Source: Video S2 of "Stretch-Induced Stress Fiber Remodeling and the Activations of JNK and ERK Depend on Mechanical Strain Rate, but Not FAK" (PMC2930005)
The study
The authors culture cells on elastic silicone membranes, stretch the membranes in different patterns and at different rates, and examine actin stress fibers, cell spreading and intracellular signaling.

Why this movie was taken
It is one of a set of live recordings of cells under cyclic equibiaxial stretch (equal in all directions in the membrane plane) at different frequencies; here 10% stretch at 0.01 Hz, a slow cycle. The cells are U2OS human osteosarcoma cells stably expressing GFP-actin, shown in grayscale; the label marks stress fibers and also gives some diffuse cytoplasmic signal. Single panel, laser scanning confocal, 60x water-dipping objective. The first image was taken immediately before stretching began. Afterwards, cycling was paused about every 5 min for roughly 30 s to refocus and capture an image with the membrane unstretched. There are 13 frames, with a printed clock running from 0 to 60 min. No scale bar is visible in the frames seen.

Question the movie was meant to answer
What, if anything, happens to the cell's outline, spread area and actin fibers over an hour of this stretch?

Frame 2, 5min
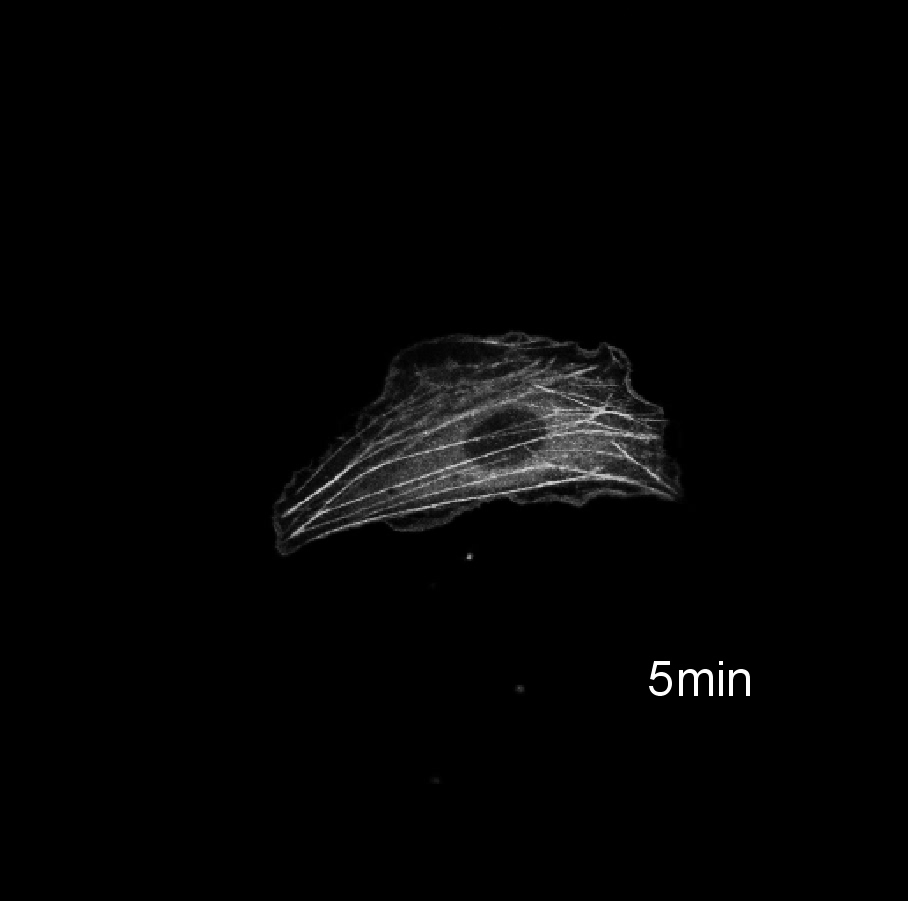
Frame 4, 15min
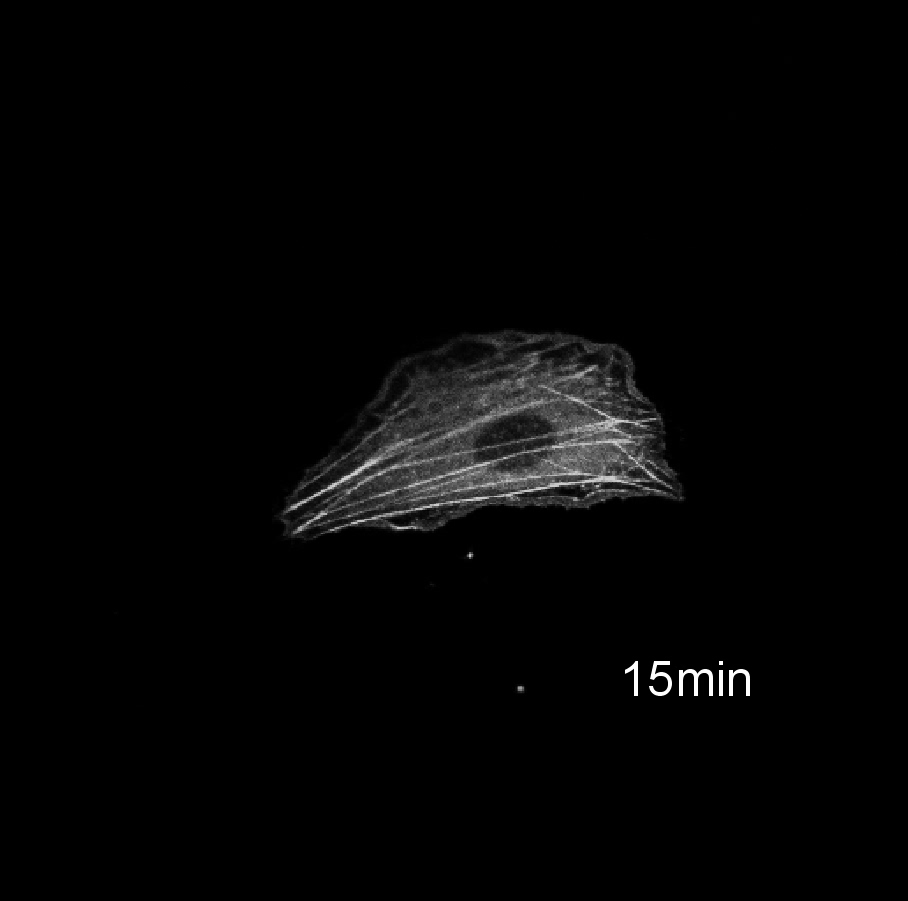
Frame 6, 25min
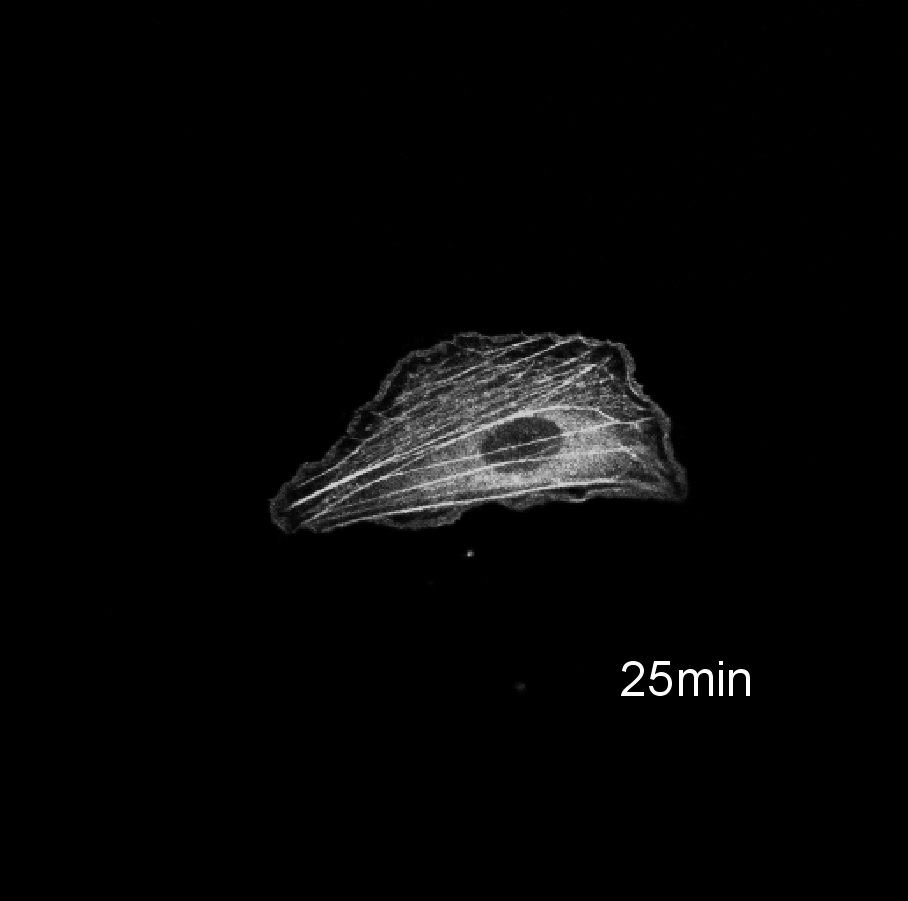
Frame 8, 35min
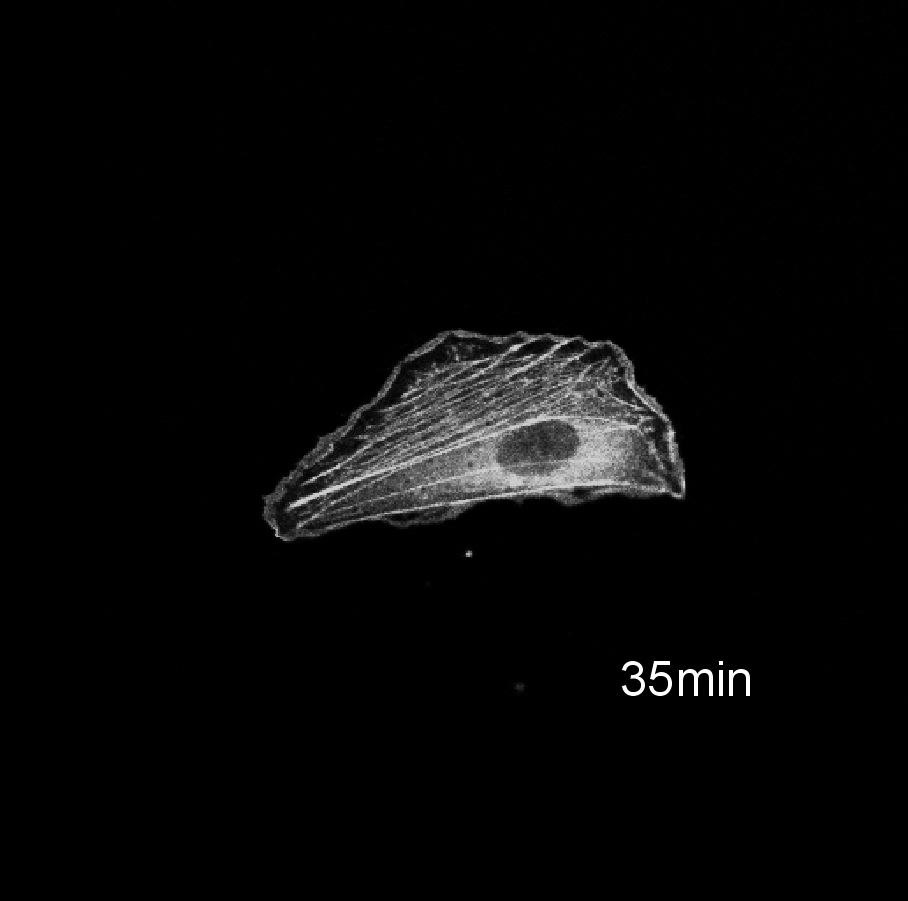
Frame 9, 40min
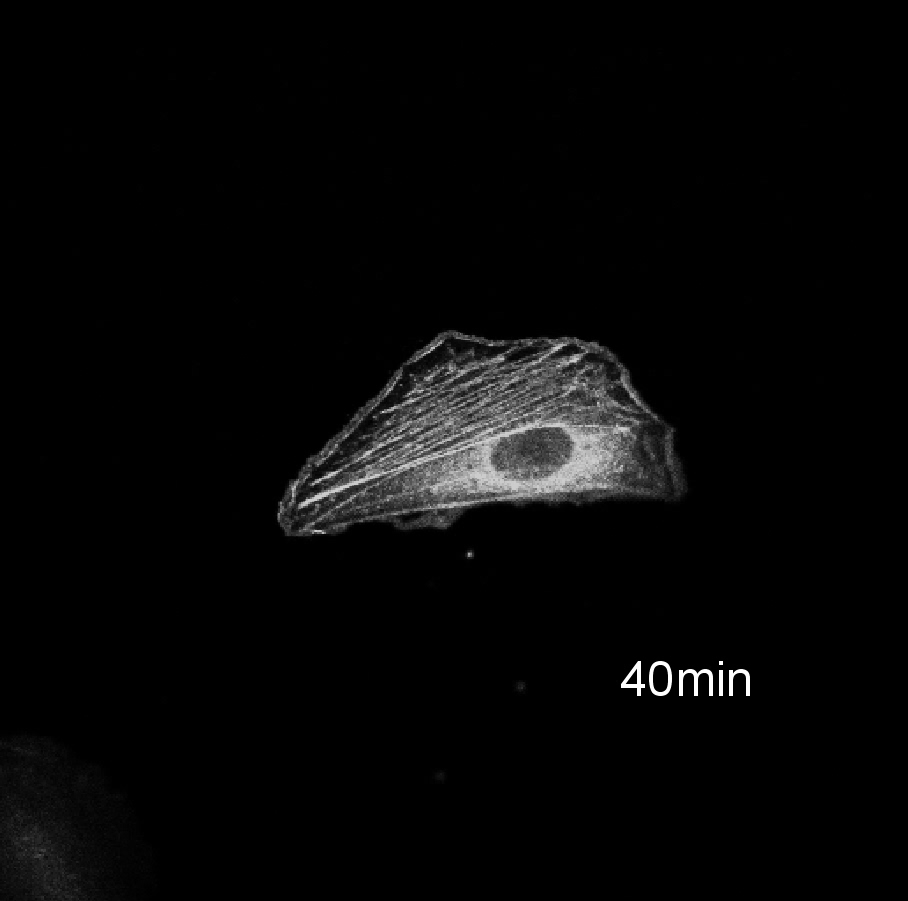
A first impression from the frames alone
New parallel convex-side array is in place before the nuclear bundle is lost, as if load moves sideways within the cell. Frames: straight parallel fibers fill the formerly fiber-poor convex lamella by 20-25 min and are prominent at 30 min. The straight bundle over the nucleus is still present at 30 min and gone by 35 min, and the concave-edge bundle survives throughout. The cell ends with two load-bearing zones, a convex array and a concave-edge cable, and a fiber-poor corridor around and ahead of the nucleus. Known: stress fibers form a mechanically coupled network, and reduced tension favours their disassembly. Inference: the convex array may take over tension and unload the central bundles, so loss would follow compensation rather than damage. That would explain how spread area is kept while individual fibers fail. The notes describe both events but do not link their order to load transfer.

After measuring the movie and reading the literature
Fibers above nucleus fade as edge fibers appear
In one slowly stretched cell, straight actin fibers appeared near the outer edge before the last clear fiber over the nucleus vanished, but fibers in the middle were already drifting and thinning, so ordinary fiber turnover explains this at least as well as a hand-over of load, which was not tested.

The idea to test was that new convex fibers take over load before the bundle over the nucleus is lost. Force was not measured, and there is no unstretched cell or second cell under this regime, so cause cannot be tested here.

In this one cell, part of the order is real. Fiber contrast in the outer convex lamella was low through 15 min and rose at 20-30 min to about 0.14. Over the nucleus, the upper of two tracked fibers (A) kept its contrast until 30 min and was undetectable at 35 min. Spread area varied by about 5%.

Other measurements weaken the sequence. The nuclear zone was losing fibers from 0 to 15 min, before the outer gain. Left of the nucleus, A thinned gradually from about 10 min. The lower fiber (B) faded over the nucleus but was still detected on the left at 50 min, so it was not simply gone at 35 min. A knot of bundles right of the nucleus had vanished by 5 min. Convex fibers just inside the lamella were present from the start with no net gain. After the loss, both the convex array and the concave cable became fainter, although rising diffuse signal may contribute.

The reader missed the motion. Both fibers moved about 25-29 px toward the concave side in 30 min, and the nucleus moved 24 px that way in an hour. Almost half of the fiber shift came in the first 5 min, so this is not a steady flow. My preferred reading, at about 60%, is inward drift with ordinary turnover. It matches U2OS arcs that flow inward while low-tension fibers are removed, and cables that carry the nucleus rearward in fibroblasts. That this is the mechanism here is inferred.

Focus is the main technical doubt. Whole-cell sharpness is lower from 35 min on, and the bottom edge is soft at 35, 40 and 60 min, but it is sharp at 45 and 55 min with A still missing. A lasting plane shift is not excluded.

None of three other movies shows the sequence, by eye in 5 enlarged cells, and none uses this stretch. At 1 Hz, perinuclear actin strengthens in both central cells.

The paper reports only spread area for this condition. I rate this as a single-cell case of known fiber turnover. Load transfer is neither shown nor excluded.

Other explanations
1. Load transfer to the convex array (about 13%). For: A over the nucleus stays strong until after the convex gain. Against: nuclear-zone loss and A's thinning left of the nucleus start earlier; after the loss both the convex contrast (0.140 to 0.07-0.09) and the concave cable get weaker, not stronger, though rising diffuse signal may dilute both; in S4 a convex fan coexists with a gained bundle near the nucleus. Force untested.
2. Detachment or snapping at the right-hand end (about 12%). For: abrupt loss of A over the nucleus; the nucleus moves right until 35 min, then returns about 14 px; right-hand junctions rearrange. Against: no retracting end seen at 5 min sampling; A thinned gradually on the left; the rightward nuclear move was slow.
3. Focal-plane change (about 15%). For: hand refocusing; whole-cell sharpness drops from 0.092 at 30 to 0.081 at 35 and 0.076-0.079 later; bottom-edge sharpness 0.187, 0.167 at 35-40 min and again 0.225, 0.199 at 50 and 60 min; nucleus/perinucleus ratio rises from 0.36 to 0.39-0.45; nuclear area falls from 3,280 to 2,880 px. Against: bottom edge is sharp at 45 and 55 min (0.301, 0.293) with A still missing; A is also lost left of the nucleus while B and the fan remain there; nuclear area was falling from 20 min.
4. Bleaching or display gain: unlikely, since mean signal rises overall and contrasts are locally normalised; rising diffuse background can still lower contrast.
5. Convex fibers present but out of focus at 0-15 min: unlikely at 0 min, when the lamella edge was sharp (0.344), not excluded at 15 min (0.201).

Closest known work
Nearest, opened: PMC4714978. U2OS arcs flow inward and fuse into ventral fibers; fibers not under tension are removed by ADF/cofilin, contractile ones protected. Same: cell line, flow, assembly alongside selective loss. Differs: no cyclic stretch; fibers lost there are central dorsal fibers perpendicular to arcs. What is left as new: only the within-cell timing under 0.01 Hz equibiaxial stretch, in one cell.
PMC8043254 (opened): dorsal cables move rearward with the nucleus in fibroblasts. Same: cables and nucleus move away from one edge. Differs: wound-edge fibroblasts, no stretch.
PMC7596055 (opened): uniaxial cyclic stretch adds stable perinuclear cap fibers. Same: fiber subtypes followed under cyclic stretch. Differs: uniaxial, epithelial, and cap fibers are gained, the opposite of here.
PMC4352062 (not opened, truncated abstract): differential tension of U2OS bundles; transfer not seen in what I read.
PMC2656616 (not opened, listing): model of frequency-dependent alignment.

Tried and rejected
First crop missed the cell; no evidence from those. A broad convex-zone fiber fraction showed no gain (0.65 at 0, 0.56 at 30 min); it includes curved arcs and edges, so the narrower oriented window with orthogonal control was preferred, a choice made after seeing the broad result. The first drift calculation failed and was redone. The second bead gave no usable position, so alignment rests on one bead and does not correct rotation or local strain. On rechecking a check, I had first mislabelled the fibers left of the nucleus; by position and slope A is the y149 peak and B the y161 peak at 30 min, so B is not lost there at 35 min. S1, S3 and S4 were judged by eye, with no strip measurement; the call limit is used up. Keyword searches for direct load transfer between stress fibers found no matching paper, which is weak evidence.

